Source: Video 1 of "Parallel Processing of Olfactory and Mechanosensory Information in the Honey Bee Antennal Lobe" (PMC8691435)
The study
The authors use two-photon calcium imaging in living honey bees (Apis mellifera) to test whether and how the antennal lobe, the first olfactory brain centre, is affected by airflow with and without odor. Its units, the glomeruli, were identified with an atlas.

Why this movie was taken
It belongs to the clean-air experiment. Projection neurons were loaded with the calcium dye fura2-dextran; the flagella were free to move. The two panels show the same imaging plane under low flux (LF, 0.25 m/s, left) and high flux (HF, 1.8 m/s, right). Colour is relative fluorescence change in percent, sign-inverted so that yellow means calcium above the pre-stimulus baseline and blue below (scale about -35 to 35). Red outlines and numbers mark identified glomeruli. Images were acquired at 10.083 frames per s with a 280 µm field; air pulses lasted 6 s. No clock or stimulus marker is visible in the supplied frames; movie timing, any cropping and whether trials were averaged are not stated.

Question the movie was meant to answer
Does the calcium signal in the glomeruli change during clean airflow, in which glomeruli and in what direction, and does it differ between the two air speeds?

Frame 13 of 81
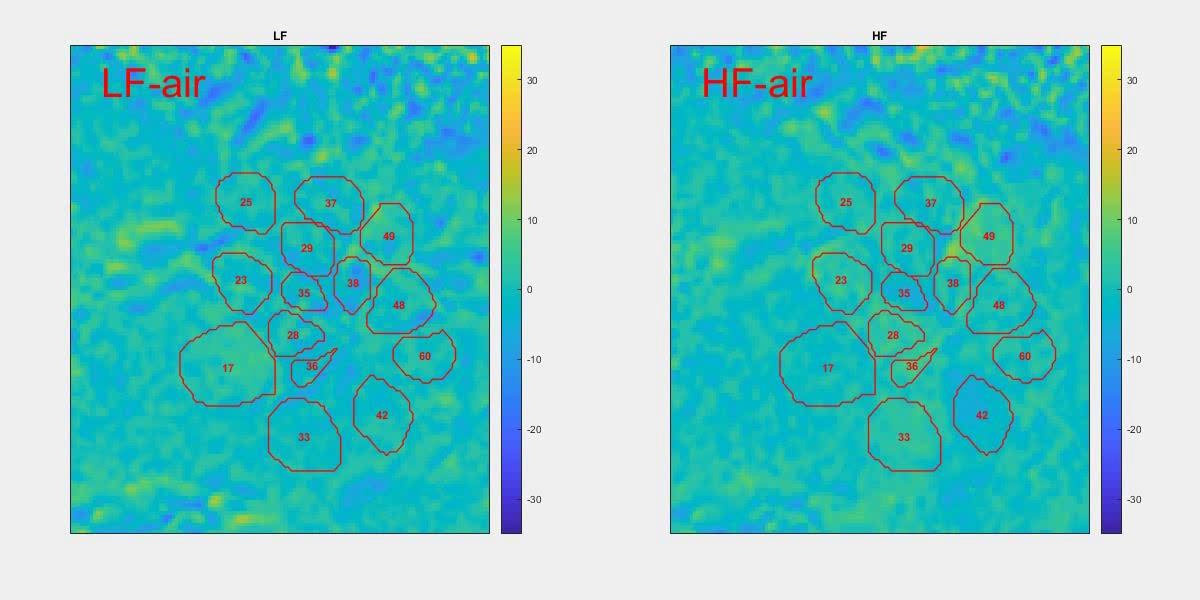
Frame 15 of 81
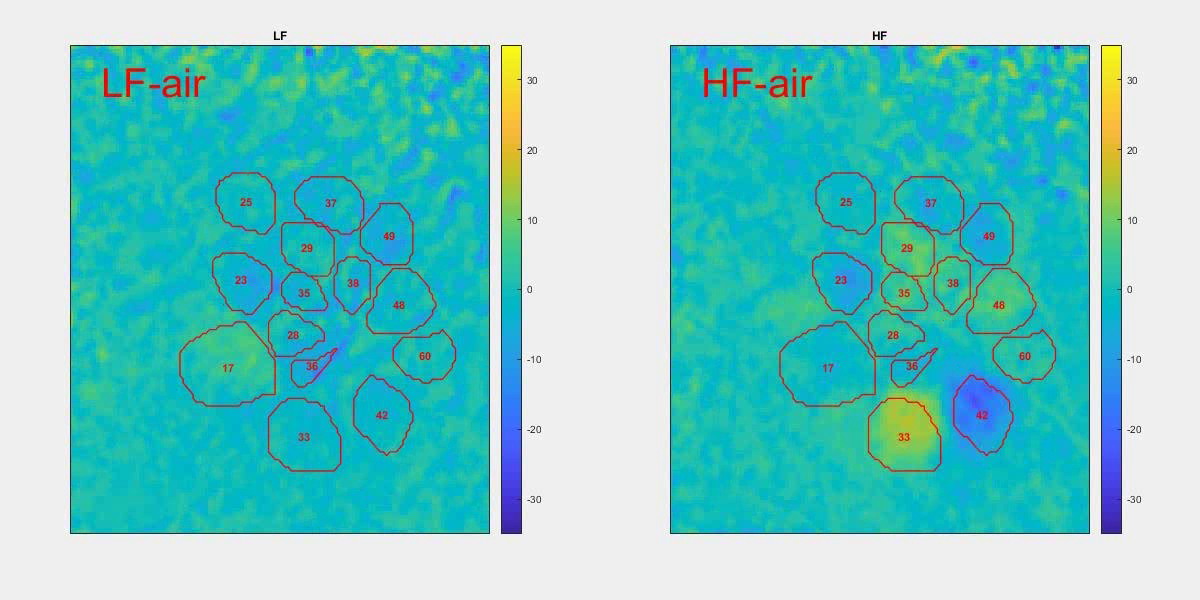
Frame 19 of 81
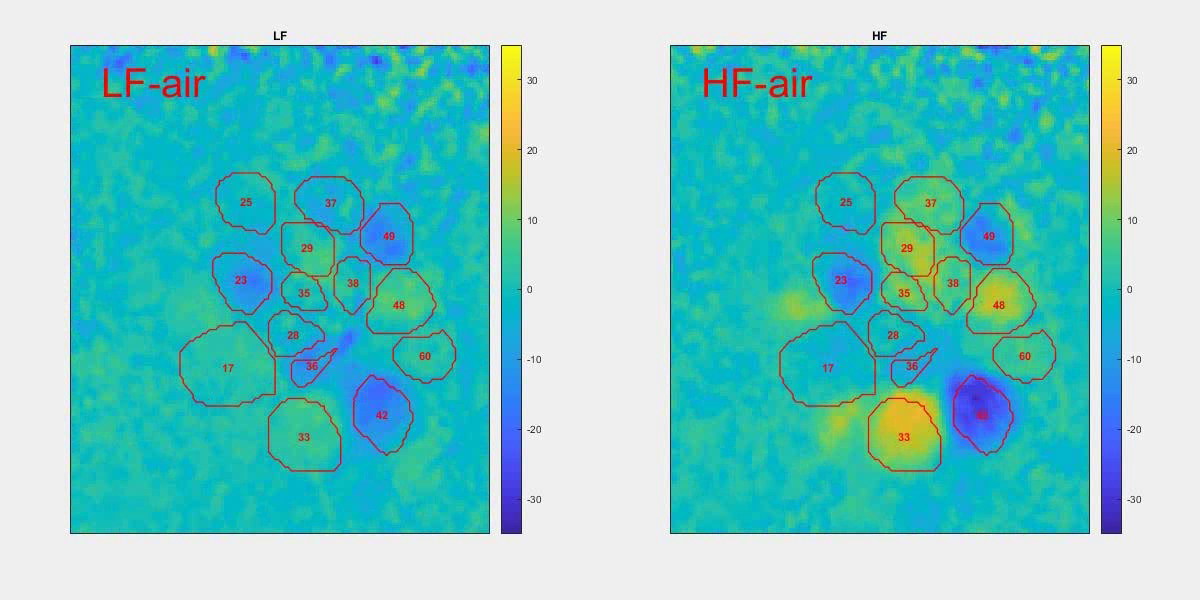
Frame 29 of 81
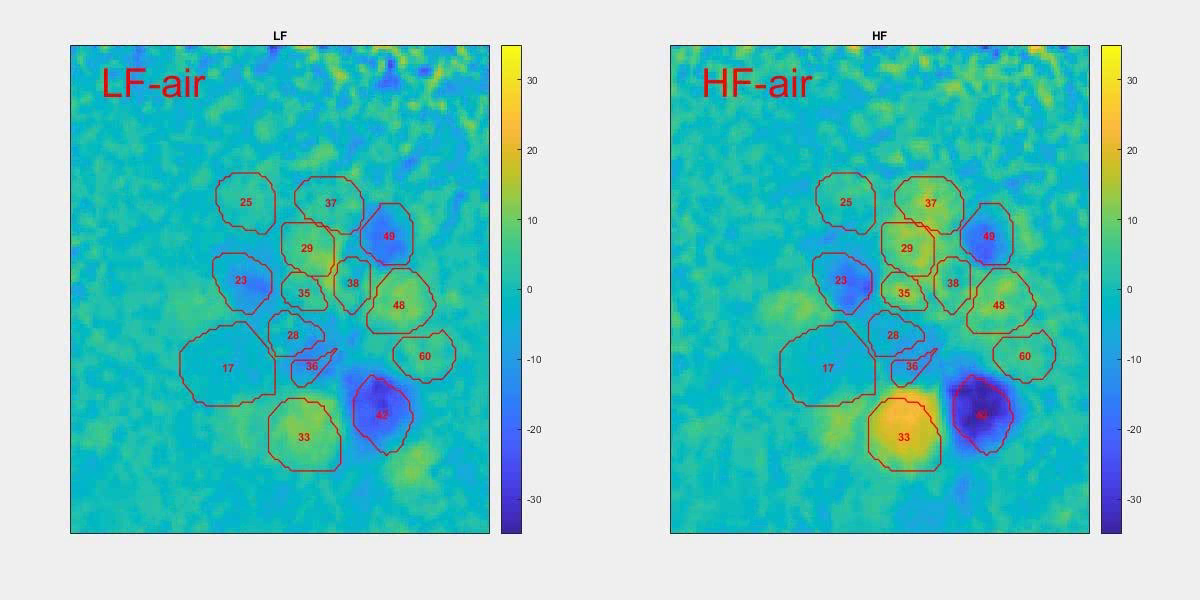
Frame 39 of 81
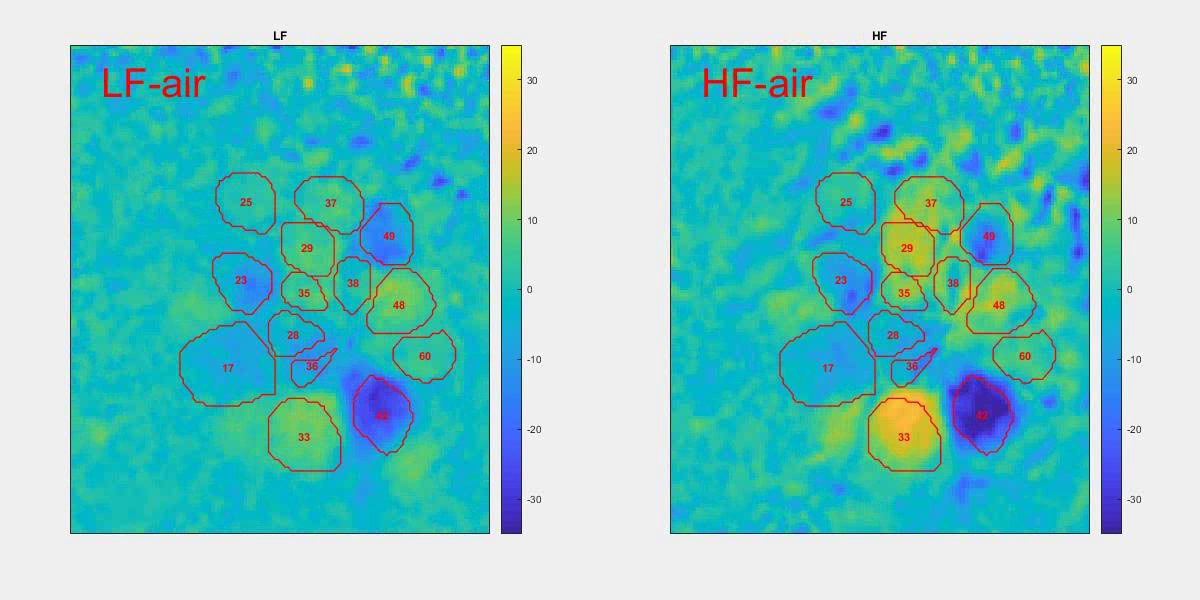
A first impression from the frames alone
Wind suppression takes two forms: flow-scaled and delayed in 42, nearly all-or-none in 23 and 49. Frames: 42 dips from about frame 13 and approaches the scale floor under HF. Under LF it lags by roughly 0.25 s and holds near 25-30% below baseline. Glomeruli 23 and 49 start together near frame 15 at both speeds and reach similar depth. One delayed or weakened air stimulus acting on all glomeruli cannot give both patterns. Inference: 23 and 49 may already have lost their removable spontaneous drive in weak wind, or may receive a threshold-like inhibitory signal, while 42 receives graded inhibition or graded loss of receptor input. Together they could separate wind presence from wind strength.

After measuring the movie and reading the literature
Wind-speed split among suppressed glomeruli: one bee only
In the filmed bee, stronger wind quiets one odour-centre unit (42) sooner and more deeply while two others (23 and 49) change less clearly, but the paper's seven bees do not show this split on average, so it looks like a feature of this bee and not a general wind code.

Clean air quiets some glomeruli of the honey bee's first smell centre and excites others. The first reader proposed two forms of quieting: graded and late in glomerulus 42, nearly all-or-none in 23 and 49. The cause cannot be tested here: there are no single trials, only two air speeds, no blockers, and one bee in the movies.

The part about 42 is real. In Video 1 it is deeper in strong wind (-29.5 against -21.1 at frames 20-25) and starts about 0.2 s earlier. Over all four movies, five weak-wind and three strong-wind runs separate completely in depth and start time (p 0.018 each, the smallest value possible). Clipping cannot create this: the paper's unclipped trace shows about -27 against -20. Both panels of Video 1 share a motion artefact at frame 12, so the air began together.

The part about 23 and 49 is mixed. Their depths overlap over the same runs, as the reader implied, although overlap in so few runs does not prove equality. Glomerulus 23 is deeper in strong wind in 3 of 3 paired runs, yet two extra weak-wind runs in Video 4 reach strong-wind depth. Its start is also later in weak wind, by about half the lag of 42, with no overlap. In Video 1 strong wind first deepens 23 and then lets it recover, so it is not a simple switch. A late start is not special to 42: wind-excited 33 lags more.

If weak wind had removed all spontaneous drive, nothing could lower 23 and 49 further; 3-hexanol in the same weak flow takes them to about -20, and waggle lifts both to near zero. A threshold-like inhibition remains possible.

The seven-bee data speak against a general code. On average 42 does not differ with speed (-8.39 against -7.81); 49 does, turning to excitation in strong wind. By eye, 1 of 4 bees with clear suppression of 42 is clearly deeper in strong wind, and 1 of 7 bees shows strong suppression of 49; by inference both are the filmed bee. The equal group mean of 23 agrees with the reader. The later start of 42 may be shared by other bees; I did not measure it.

The authors state that inhibition stayed constant with airflow and plot this bee's traces. Opened moth-based models already describe suppression and speed-dependent response types. I conclude that this is a real individual pattern, mostly plotted already, and that the two-form wind code is not supported.

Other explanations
1. Reader, version A: 23 and 49 have lost all removable drive in weak wind. Test available and against it in this bee: 3-hexanol at the same LF flow takes 23 from -12.4 to -19.9 and 49 from -14.3 to -20.2, while LF alone stays at -12.2 and -15.2 (one run each). For 23 the odour effect is also significant across bees (-3.79, Suppl. Table 3); for 49 it is not listed there. About 3%.
2. Reader, version B: threshold-like inhibition of 23 and 49 with graded inhibition of 42. For: overlapping depths over 8 runs; group mean of 23 equal at both speeds. Against: 23 is deeper at HF within 3 of 3 paired runs, starts later at LF, and waggle in LF lifts 23 to +2.8 and 49 to +0.8. In HF waggle lifts 23 (-1.5) but not 49 (-14.1). Not excluded in this bee; needs more speeds. About 15%.
3. One later or weaker stimulus acting alike on all glomeruli. A shared lag of about 0.5 frame is expected from jet travel over 15 mm (arithmetic from Methods). Against as sole cause: lags range from about 0.6 frame or less (49) to 6 (33). Probably contributes.
4. Clipping, motion or drift. Clipping works against the 42 effect; motion is confined to about frames 12 and 72; drift can explain part of the 49 variation. Under 5% for 42.
5. Order or carry-over: Suppl. Figs 5-6 say panels follow delivered order, Methods say pseudorandom; unresolved.

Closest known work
PMC8691435 (source, read): nearest. Plots these responses in this and other bees and reports constant inhibition across speeds on average. Left as new: only the within-bee run-to-run separation of 42 and its later start at LF, from one bee.
PMC13596557 (opened at passages; preprint model): uniform wind input yields sustained, transient, biphasic and offset (suppressed) types through uneven slow inhibition, and a cell's type changes with wind speed. Same: speed-dependent, cell-specific patterns. Differs: spiking model, no identified bee glomeruli.
PMC9667105 (opened at passages; review plus model): moth patterns depend on wind strength; cites the source paper. Differs: no graded versus all-or-none suppression in the passages read.
PMC8529024 (search result only, not opened): mechanosensory input and odour pulse tracking model.

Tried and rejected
Automatic outline segmentation failed; circles of four radii used. My own first reading, that 23 scales with speed as much as 42, was withdrawn: over all 8 runs its depths overlap. I had also said that Video 4 could not help; its LF runs do. Floor of spontaneous drive: rejected in this bee by odour-deepened suppression. Clipping as cause of the 42 effect: rejected by Suppl. Fig. 6. A single common delay: rejected by the spread of lags. Generality of the 42/49 contrast: not supported by Suppl. Table 2, Fig. 1E or Suppl. Fig. 3. Per-bee plots were read by eye, not digitised.

